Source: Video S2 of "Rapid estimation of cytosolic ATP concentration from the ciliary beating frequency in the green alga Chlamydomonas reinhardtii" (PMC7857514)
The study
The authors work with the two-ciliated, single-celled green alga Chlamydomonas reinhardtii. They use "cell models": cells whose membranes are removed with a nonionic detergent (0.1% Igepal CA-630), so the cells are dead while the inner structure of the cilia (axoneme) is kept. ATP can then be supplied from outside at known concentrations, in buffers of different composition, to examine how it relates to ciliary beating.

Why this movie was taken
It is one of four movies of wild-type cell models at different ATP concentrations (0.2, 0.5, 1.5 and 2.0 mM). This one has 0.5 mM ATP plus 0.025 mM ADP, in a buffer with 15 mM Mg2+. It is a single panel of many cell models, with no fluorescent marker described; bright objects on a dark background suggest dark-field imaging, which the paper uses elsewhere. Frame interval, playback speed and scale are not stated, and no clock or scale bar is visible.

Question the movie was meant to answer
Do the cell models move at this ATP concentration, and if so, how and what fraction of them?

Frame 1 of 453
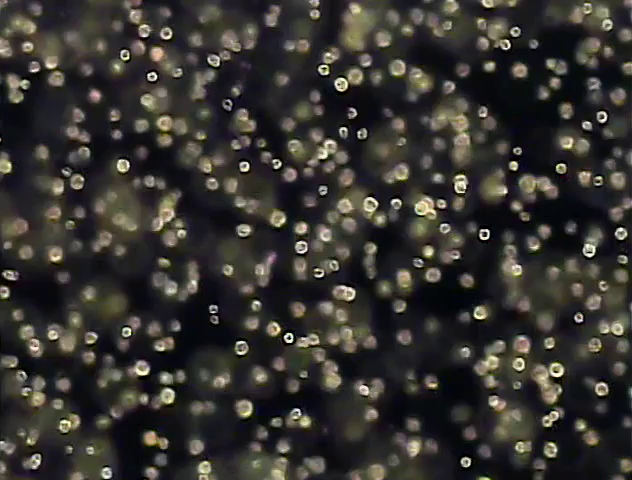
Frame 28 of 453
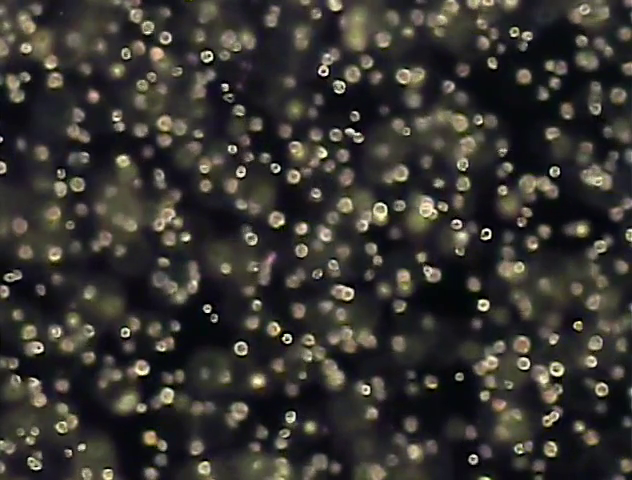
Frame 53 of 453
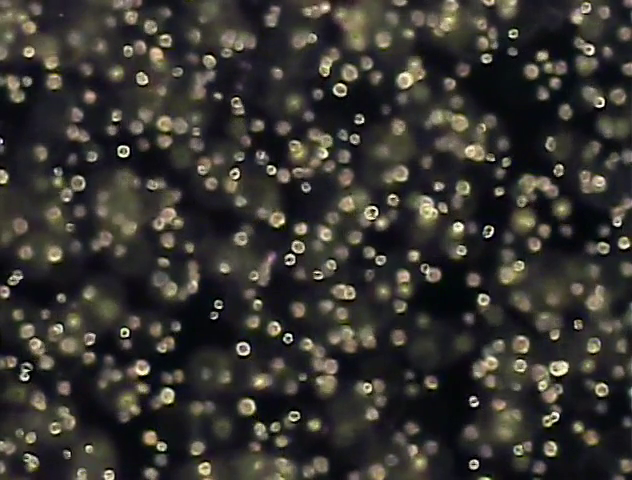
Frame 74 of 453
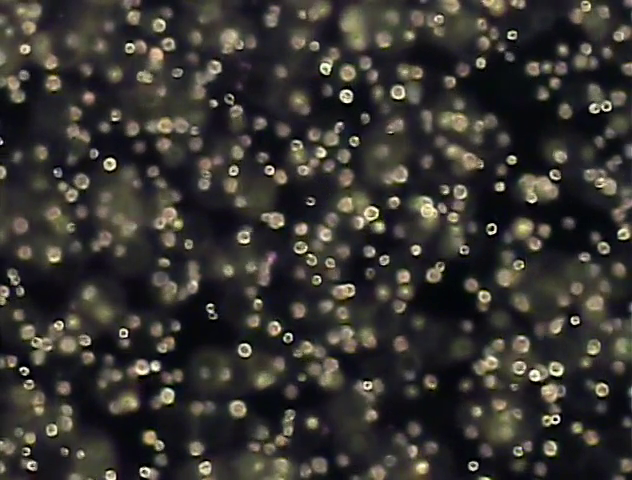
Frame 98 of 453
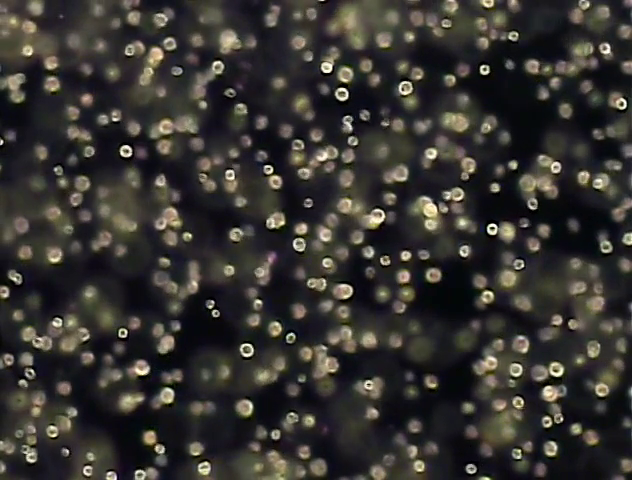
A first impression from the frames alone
Paths may straighten with ATP: speed seems to rise more than turning rate. The notes report movers about 1.8 times faster at 1.5 mM than here, while the median loop shortens only from about 23 to 20 frames. Distance per loop is speed times period, so its ratio between movies does not depend on frame rate: about 1.6 times longer per loop at 1.5 mM. Between 0.2 and 0.5 mM the two changes roughly cancel. If real, ATP does not just speed up one fixed beat; it lowers path curvature, perhaps by recruiting the weaker axoneme or changing waveform. The comparison is not visible in this movie alone, and median speed and median period may come from different subsets.

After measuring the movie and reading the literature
Loop size barely changes as models speed up
Dead algal cells re-powered with ATP, when they circle, trace loops of roughly similar size in four movies spanning about a 2.5-fold range of speed, and the apparent straightening in one movie comes mainly from a separate group of fast, straight swimmers.

The decisive test, raising ATP on the same tracked models with both axonemes in view, cannot be run on these files. What can be tested is whether the claimed 1.6-fold longer loop holds when speed and period come from the same models.

It does not. Loops last about 20-22 frames here and 17-24 in the companion movie, and the fastest tenth of objects is 1.8 times faster there, so the raw ingredients are real. But among loopers the companion is only 1.22-1.31 times faster and loops are 1.08-1.32 times longer; four of six estimates exclude no change, two do not. Mostly-looping tracks, 303 against 304, have the same curvature (ratio 1.06, interval 0.96-1.18).

The excess comes mainly from another group. Fast straight segments appear in 244 of 726 mover tracks in the companion but 26 of 560 here; dropping those tracks cuts the speed ratio from 1.39 to 1.14. The first reader named this as a refutation. Against a clean split, 15 of 86 longer fast-straight tracks also loop, and over all movers curvature in the companion is 0.69 of that here. Population paths there are straighter; the loopers' are not by that measure.

Across the four movies looper speed rises 2.3-2.7-fold and turn rate 1.7-2.3-fold, while loop path rises about 1.3-fold in the longer windows. Short windows give 1.75, from 13 slow loopers. Cell diameter is the same in all movies. A roughly fixed loop is what a similar stroke at a higher beat rate would give, but the stroke was not seen. Isolated axonemes show frequency changing strongly with ATP and mean amplitude little.

The ATP values are uncertain. The label 'Video S4' sits on the PDF of supplementary figures, and speed rises in file order, so labels are probably shifted by one. This movie and its companion would then be 1.5 and 2.0 mM, about 57 and 61 Hz by the paper's fit. The 22-31% speed gain exceeds that 7%, which counts against the shift or points to another difference. No clock or beat line could settle it.

The cause of the extra straight swimmers is untested. ATP, preparation and focal plane all remain: 25% of detections are sharp there, against 37% here. In what I read, the source paper reports beat frequency only.

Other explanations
1. ATP truly straightens paths by waveform change or recruitment of a weaker axoneme (about 15%). For: loop path 1.08-1.32x, population curvature 0.69x, fast straight tracks 244 of 726 vs 26 of 560, and 15 tracks that both loop and run straight. Against: looping-track curvature unchanged (1.06), no rise from other2 to main, one movie per condition. The decisive test (ATP step on the same models) cannot be run.

2. Preparation or focal plane explains the extra straight swimmers in other4 (about 50%; compatible with the best explanation). For: 25% of its detections are sharp, vs 37% main, 44% other1, 81% other2, so it may sample models away from the glass. Against: main is not much sharper than other4; other1 is also partly out of focus yet has 0 of 534 fast straight tracks, though its models may be too slow to pass the speed cut.

3. Different magnification (under 5%). Against: same cell diameter.

4. Different frame rate. Cannot change path per loop; could change cross-movie speed and turn rate. Untested: no clock, no clear aliased beat line.

5. Tracking or window bias. Moves the path ratio from 1.08 to 1.26 and removes slow loopers at 64 frames; does not give 1.6 for other4/main.

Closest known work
Nearest: PMC12242449 (opened by keyword): isolated Chlamydomonas axonemes at several ATP levels; frequency depends strongly on ATP, mean amplitude does not. Same: ATP speeds a similar beat. Differs: isolated axonemes, static mode removed, no swimming paths. Left as new: only a rough loop-size constancy in whole cell models, which that result would lead one to expect.

- PMC7857514 (source, opened): ATP raises beat frequency in these models; no paths.
- PMC7617974 (opened by keyword): live cells roll at 1-2 Hz from a non-planar beat, and slight force imbalance gives superhelical paths. Differs: live cells and model, no ATP series.
- PMC12053360 (opened by keyword): demembranated uni1 models rotate with mixed handedness at 1 mM ATP (10 of 56 clockwise). Differs: one cilium, one ATP level.
- PMC4924999 (opened by keyword): static curvature and dynamic beat are separable. Differs: no path series in the passages read.

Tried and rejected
Resolving the beat by aliasing to settle ATP labels and frame rate: no usable line. First loop fit without a minimum turn count: periods piled up at the 49-frame limit, replaced. Path from smoothed speed: 12% low in the synthetic test, replaced by 2*pi*R. The 26% 'straight' share of other1 at 64 frames: slow models seen for less than two loops; none is fast. A separate Video S4 file: not available.

